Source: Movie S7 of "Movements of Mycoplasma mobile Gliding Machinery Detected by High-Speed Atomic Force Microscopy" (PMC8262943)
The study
M. mobile is a flask-shaped, wall-less bacterium that glides on solid surfaces. Earlier electron microscopy showed chains of particles under its membrane, thought to be an ATP-driven motor. The authors scan the upper surface of cells (binding-activated strain, gli521 P476R) fixed to glass with a fine probe, in buffer with glucose.

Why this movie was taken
It belongs to a series at 0, 15.4, 76.5 and 765 mM sodium azide, an ATPase inhibitor; this is the 765 mM one. Single panel, no fluorescence: colour shows relative surface height, brighter being higher. The paper treats the bright spots as the chain particles. The field is 200 by 200 nm (100 by 100 pixels, 2 nm per pixel), one frame per 330 ms, with a printed clock from 0.00 to 21.45 s. Frames were bandpass filtered, drift corrected and averaged over three consecutive images. The cell front is toward the upper left.

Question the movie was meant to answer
How do the positions of individual particles behave over time at this azide concentration?

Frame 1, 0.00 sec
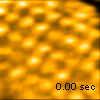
The upper surface of a fixed *M. mobile* cell is being scanned, and the bumps are probably motor particles pressing up against the membrane from inside. With no rigid wall in between, the probe can feel structures beneath this soft surface. In other work, the internal chains contain relatives of F1-ATPase subunits. ATP hydrolysis there is thought to drive surface proteins, including the crank Gli521 and the leg Gli349, which catch and release sialylated glycans to pull the cell forward. The P476R strain binds more firmly, which should help hold the cell still.

Azide typically stalls F1-type ATPases by stabilising an inhibitory ADP-bound state. The test is whether particles still shift when hydrolysis should be strongly suppressed, although 765 mM could also stress the cell osmotically.

At this moment the array is intact: particles about 20 nm long sit roughly 30 nm apart in rows running obliquely from the front toward the rear, so azide has not dismantled the chains. Some particles stand high and others barely rise, perhaps because they lie at different depths or contact the membrane differently. The surface drops away at one corner, probably the cell's edge. One frame, averaged over about a second, cannot show whether the motors are stalled.

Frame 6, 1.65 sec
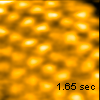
Most motor particles are holding station, as expected if azide has slowed their ATPases, but one is not. Near the cell's edge, a single particle spreads out from about 0.99 s, and by 1.65 s its centre lies roughly 7 nm away, mostly across its row toward the cell's right. Its neighbours stay within about 2-3 nm of their starting places, so this is neither whole-cell drift nor a chain sliding as a unit. The broad outline partly reflects averaging of old and new positions, so the actual shift may have been faster.

A residual ATP-driven step could explain it: isolated chains still turn over about 0.03 ATP per second per catalytic subunit at 154 mM azide, against 0.09 without it (PMC6935860). Thermal wobble of a loosely held particle or a nudge from the probe would also do, and one event cannot decide. The unit just ahead of it in the same row begins to sink in place, and toward the rear one particle becomes more prominent as another fades. These probably reflect changing contact with the membrane, and height alone does not show motor stepping.

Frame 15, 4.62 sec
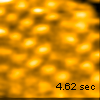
The displaced motor particle near the cell's edge proves to be on an excursion, and it comes most of the way back. It moves slightly further by 1.98 s, to about 8 nm from its starting place, stays there for some 2 s, then blurs at 3.96-4.29 s and by 4.62 s lies within about 3-4 nm of where it began. Both passages last about as long as the averaging window, so each jump may have been abrupt. A tethered particle with two resting positions would behave this way, whether thermal energy or a rare residual ATPase cycle tips it over. The unit ahead of it in the row sinks away by 2.31 s and leaves a gap, so the two may have been mechanically coupled, though the link is a guess.

Most other particles remain within about 2-3 nm. One in the rearward part of the field flattens by 2.64 s, reappears several nanometres off by 3.30 s, then sharpens by 4.62 s about 4-5 nm from its starting place. This wandering path fits loose membrane contact better than a clean step.

In a row near the front, one particle rises by 3.63 s while the next one rearward sinks. Opposite changes so close together suggest local tilting.

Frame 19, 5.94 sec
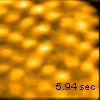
The motor array stays in place for another 1.3 s: the rows keep their spacing and most particles remain within about 2-3 nm, consistent with ATPases held by azide. A central particle edges about 3-4 nm toward the cell's right, gradually and without a distinct jump. Several particles nearer the front shift by similar amounts in roughly the same direction while others barely move, so uneven residual drift or slight membrane deformation is as likely as motor movement.

The clearer change is in height near the cell edge. One particle fades steadily, its rearward neighbour stands out more sharply, and a faint shoulder on the side toward the cell interior resolves into a separate particle. No particle visibly travels from the fading site to the emerging one, so the emerging particle was probably already there and is now pressing more firmly against the membrane. Local membrane flexing or passive tilting could do this without ATP hydrolysis, though the heights alone cannot rule out a conformational change.

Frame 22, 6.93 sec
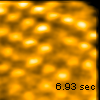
A motor particle near the cell's edge shifts about 6 nm, mostly across its row toward the cell's right, moving steadily from 5.94 to 6.93 s while it stands higher and sharper. It is probably the one that emerged earlier. Its neighbours in the row hardly move, so drift cannot explain this, and the shift turns a kinked stretch into a nearly straight line spaced about 30 nm. The chain links may have pulled a loosely held particle back into line, which would need no ATP. A residual ATPase step would look similar, and averaging blurs the true speed, so an abrupt jump could appear this gradual.

In the adjacent row toward the cell's left, the particle that made the earlier excursion sinks and slides about 4 nm the other way, completing its return and widening the gap between the two from about 34 to 42 nm. Membrane flexing between the rows could move both, but their timing does not establish coupling. Most other particles stay within about 3 nm, so azide leaves small, local movements without visible chain travel.

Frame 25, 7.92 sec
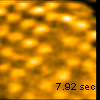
Most motor particles stay within about 2-3 nm of their places, so the chains remain intact under azide while individual particles change how they meet the membrane. The clearest change is a rear-central particle that sinks steadily over about a second, leaving only a faint patch. Its row neighbours hold position, about 64-66 nm apart, so it has probably tilted or lost membrane contact rather than left the chain. Closer to the cell edge another particle also flattens, which adds to a picture of local loosening. The edge-row unit that has just shifted stays the tallest feature in the field, which argues against uniform sinking of the cell.

That unit creeps about 3 nm more, toward the front and the cell's right, mostly after 7.26 s. It now bows slightly past the line of its neighbours, so simple elastic realignment does not fully account for its movement. In the row toward the cell's left, the particle that made the earlier excursion slips about 4 nm frontward, stretching the spacing to the unit behind it from about 31 to 36 nm. The links evidently allow this much play. Thermal wobble would suffice, but a residual ATPase-driven movement cannot be excluded.

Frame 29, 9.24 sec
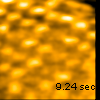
Two neighbouring motor particles in one row near the front change in opposite ways, while the rest of the array stays put. The frontmost visible one gathers from a broad, low bump into a sharp, high one, its centre moving roughly 5-7 nm across its row toward the cell's right, mostly by 8.58-8.91 s. The next one rearward sinks over the same period to a faint patch. The following two particles stay within about 2 nm, so neither drift nor chain sliding explains this. Probably the chain tilted or buckled locally, lifting one unit against the membrane and lowering the next. A residual ATPase step could do the same, and the field boundary cuts close to the moving particle, making its shift less certain.

Toward the rear, one particle fades and another near the cell edge spreads, while one ahead of them sharpens without clearly moving. The rear-central particle that sank earlier has not recovered, so some height changes last longer than a second.

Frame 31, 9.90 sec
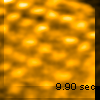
Azide-treated motor particles mostly hold their positions to within about 2 nm over these 0.66 s, so this interval shows height changes without clear stepping. In a central row, a unit that was only a faint patch rises by 9.90 s into a low, distinct bump. It fills the gap between two neighbours and restores their roughly 30 nm spacing, so the chain was probably continuous there all along, with this unit tilted or poorly pressed against the membrane. A gap in the next row toward the cell's left stays faint, which shows that recovery is local.

Further rear, a prominent particle loses height and broadens by 9.57 s without clearly moving. In the outer rows several particles lower while one between them sharpens. Some lowering may be shared, but the opposite changes suggest passive membrane flexing or tilting. Residual ATPase activity is not excluded. Abrupt dimming along the front-left and rear margins comes from frame alignment and averaging.

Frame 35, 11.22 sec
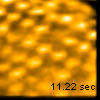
The motor array stays in register, and the clearest movement is again one unit rather than a row. In an outer row, a particle shifts about 4 nm toward the rear and the cell's left over the interval, with the largest part between 10.89 and 11.22 s, and ends slightly lower. The units on either side move no more than about 2 nm, so this is not chain sliding. Local tilting or thermal wobble is probably enough, though a residual ATPase step is possible.

The recovered central-row unit keeps rising in place, and near the rear margin the next unit resolves by 10.56 s, extending that row. The gap toward the cell's left stays faint, yet its flanking particles remain about 62-64 nm apart, roughly two chain spacings. That fits a hidden or tilted unit still linked in place, not a break. The abrupt sharpening of most particles at 11.22 s coincides with the dim margins clearing, so averaging may explain it rather than motor reactivation.

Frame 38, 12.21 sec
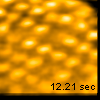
Most motor particles stay within about 2 nm, so the chains remain in register under azide; what changes is mainly how single units meet the membrane. The central-row unit that recovered earlier stays distinct and does not move. The next unit rearward in its row sharpens and shifts about 3 nm, largely toward the cell's right, mostly between 11.22 and 11.88 s. The units on either side barely move, and the slight kink in the row straightens. As with the earlier realignment near the edge, elastic links may be drawing a loosely held unit back into line, though a shift this small could also be thermal wobble, and residual ATPase activity is not excluded.

Beside the cell edge, a diffuse ridge gathers into a low bump by 12.21 s, about 30 nm behind the next unit, so it is probably a chain member pressing up more firmly. Meanwhile, one particle in an adjacent row and another near the front fade in place. The gap toward the cell's left remains faint, so its hidden unit, if present, stays poorly exposed for seconds.

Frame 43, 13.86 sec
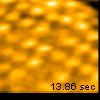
Azide still leaves most motor particles within 2-3 nm of their places, but exposure to the probe proves reversible. The central-row unit that recovered earlier sinks again, mostly by 12.87 s, and stays a low, broad bump with almost no change of position. It was prominent for only a few seconds, which fits tilting or loosening membrane contact rather than assembly and loss.

Two places rearward in the same row, a diffuse particle gathers into a distinct bump and shifts about 6 nm, mostly along the row toward its frontward neighbour and by 13.20 s. The unit between them barely moves, so the row did not slide; spacing to the shifted unit tightens from about 37 to 33 nm, close to the usual chain interval, perhaps through elastic linkage.

In the adjacent row toward the cell's left, the particle behind the persistent gap creeps about 2-3 nm left and rearward and its long axis turns, while the one ahead of the gap rises in place. Passive rocking could explain this, though residual ATPase activity is not excluded.

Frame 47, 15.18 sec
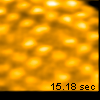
Azide-treated chains still hold register, and another hidden unit now shows itself. In the row just to the cell's left of the one with the persistent gap, a particle emerges where the surface was nearly flat: faint by 14.52 s, distinct by 14.85 s. It lies about 31 nm behind its front neighbour, which sharpens in place, so it is probably an existing chain member newly pressed against the membrane.

Beside it, the particle behind the persistent gap swings its long axis back toward alignment with nearby units, while its centre shifts only about 3 nm, mainly toward the cell's right. The particle ahead of the gap, which had risen, lowers and broadens again. These partial reversals favour passive rocking about a tethered position over progressive stepping, though they cannot exclude residual ATPase activity. The gap itself stays faint, and the central-row unit remains low and broad, so neither follows its neighbours' changes.

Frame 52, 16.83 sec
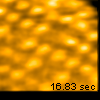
The motors remain confined under azide, and the unit that emerged in the row to the cell's left at 14.5-14.9 s has already lost its exposure. It broadens, then sinks mostly from 15.84 to 16.50 s, leaving a faint patch, while its front neighbour stays within about 2-3 nm. So brief an exposure supports an existing chain member rocking against the membrane over assembly and disassembly of a particle.

In the central row, a neighbouring pair changes in opposite ways. The unit just ahead of the low, broad one sinks between 15.51 and 16.50 s without moving more than about 2 nm, while the low unit itself rises a little. Near the front, by the cell edge, a prominent particle flattens over about a second.

Toward the rear on the cell's right, two successive units in one row instead rise. The front one shifts about 3 nm rearward and the other barely moves, leaving their spacing near 30 nm. Opposite height changes across the cell favour local tilting or membrane flexing over uniform swelling or sinking, though residual ATPase activity is not excluded.

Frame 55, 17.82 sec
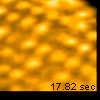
Most azide-treated motor particles still hold their places, and the clearest change is in the row nearest the cell's edge. The unit that shifted toward the cell's right at about 6-8 s, and has stood high there since, loses its height mostly between 17.16 and 17.49 s. By 17.82 s it is a low ridge stretched across the row toward the cell's left, its centre about 4 nm from where it stood, in the direction of its former place. A blend of old and new positions within the averaging would look like this, so the particle is probably travelling rather than only sinking. The unit ahead of it is already low and broad, and the next one frontward also loses height. Spacing along this stretch stays near 30 nm, so the links probably held.

In the next row inward, which lost a unit by 2.3 s, the second particle ahead of that early gap moves about 4-5 nm, mostly sideways toward the cell's right. It crosses from one side of its neighbours' line to the other, with both spacings kept near 31 nm. That fits passive swinging of a tethered particle better than chain sliding, though residual ATPase activity is not excluded. Far rearward, another unit flattens by 17.82 s almost in place.

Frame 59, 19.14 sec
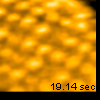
The edge-row motor particle completes a return trip. It regains a peak by 18.48 s about 7-8 nm from where it stood at 17 s, across its row toward the cell's left and somewhat rearward, in essentially the place it held before about 6 s. The unit behind it stays put, spacings to both row neighbours remain near 30 nm, and shared drift over this interval is under 1 nm, so this is a single-particle movement. It had stayed displaced for about 11 s, and each passage lasted about as long as the averaging window. That resembles a tethered particle switching between two resting positions, either thermally or through a rare residual ATPase cycle; the movie does not distinguish them.

In the central row, two neighbours trade prominence without leaving their places. The low, broad unit gathers into a clearer peak by 18.81-19.14 s, while the next unit rearward gradually loses its peak and flattens. Their spacing stays near 32 nm, again pointing to tilting or membrane flexing rather than chain sliding. At the early gap, a faint shoulder fades by 19.14 s, so any hidden unit remains poorly exposed.

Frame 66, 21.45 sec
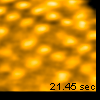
Motor particles that had lapsed recover exposure almost where they stood, so azide-treated units can re-expose after a long interval without travelling. In the row nearest the cell's edge, a unit that had been low and broad for about 8 s rises through 20.46 s and forms a sharp peak by 21.12 s, shifting under 2 nm. The central-row unit that sank at about 12.9 s also regains a clear, though lower, peak by about 20.46 s. In the row with the early gap, the second unit ahead of the gap lowers and swings about 4-5 nm toward the cell's left, mostly between 20.46 and 20.79 s. This largely reverses its earlier rightward drift and returns it to its neighbours' line, with spacings near 31-33 nm, as expected of a tethered particle.

A rear unit rises and rounds up within about 3 nm, and a shoulder reappears in the early gap, perhaps a poorly exposed member.

Over 21 s the chains never visibly slide, and the largest displacements reverse. That favours tethered units rocking about fixed places, but excluding residual ATPase activity needs comparison with azide-free cells.

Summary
*M. mobile* is thought to glide by hydrolysing ATP in chains of internal motor particles related to F1-ATPase, whose force reaches surface legs that grip sialylated glycans. With no cell wall, the membrane lets the probe feel these particles as bumps. Azide typically traps F1-type enzymes in an ADP-inhibited state, though isolated chains kept about a third of their maximum ATPase rate at 154 mM (PMC6935860). Here the chains stayed assembled in oblique rows, with units about 30-32 nm apart, from 0.00 to 21.45 s.

Most particles remained within 2-3 nm of their places over short intervals. Two near the cell edge made larger trips of about 7-8 nm, mostly across their rows. One left at 0.99-1.98 s, had come most of the way back by 4.62 s and was home by 6.93 s. The other shifted at about 6-8 s and returned at 17.2-18.5 s. Their row neighbours did not follow.

Exposure changed more often than position. A central-row unit rose by 9.90 s, sank by about 12.9 s and regained a peak by about 20.5 s. Two units, one lost by 2.3 s and a rear-central one by 7.92 s, never clearly recovered. Tilting or membrane flexing probably explains most of this.

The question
Individual particles fluctuate about nearly fixed positions and do not advance. Most clear particles end within about 4 nm of where they began, including both that made large trips; a few beside the edge or far rearward end about 7-9 nm away. No chain visibly slides.

The paper's azide-free movie, averaged to a similar 1 s, looks livelier: after 3 s about 24% of matched particles had moved more than 5 nm, against 7% here. The 15.4 and 76.5 mM movies gave 18% and 23%, so the fall is clear only at the highest dose. This supports ATP-driven movement being suppressed, but each movie shows one cell, scan speed differed, and osmotic stress or fixation could also contribute. Averaging over about 1 s hides brief steps, and the roughly 2 nm spacing change linked to nucleotide state in isolated chains (PMC6935860) is near the scatter seen here.

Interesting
1. Some units may switch between two resting positions. Both large trips went toward the cell's right and came back, with dwells of about 2 s and 11 s, and each passage took about as long as the averaging window. Rare residual ATPase cycles or thermal hopping could do this; confidence in two positions is moderate, in the cause low. Unaveraged, faster scans with ATP depleted could separate them.

2. Hidden units seem to keep their places. Particles beside the rear-central gap stay about 61-66 nm apart, roughly two spacings, to the end, and those beside the early gap stay about 58-65 nm apart. The units are probably tilted or detached from the membrane; I am moderately confident. Varying probe force, or imaging the same cell's chains by cryo-electron tomography, could test this.

3. Exposure switches unit by unit over seconds, sometimes oppositely in neighbours (9.24, 16.5 and 19.14 s). This could reflect local membrane flexing or loose motor-membrane contact; confidence in a coupled mechanism is low. Height correlations between neighbours, compared across azide doses, probe forces and an osmotic control without azide, could separate these explanations.

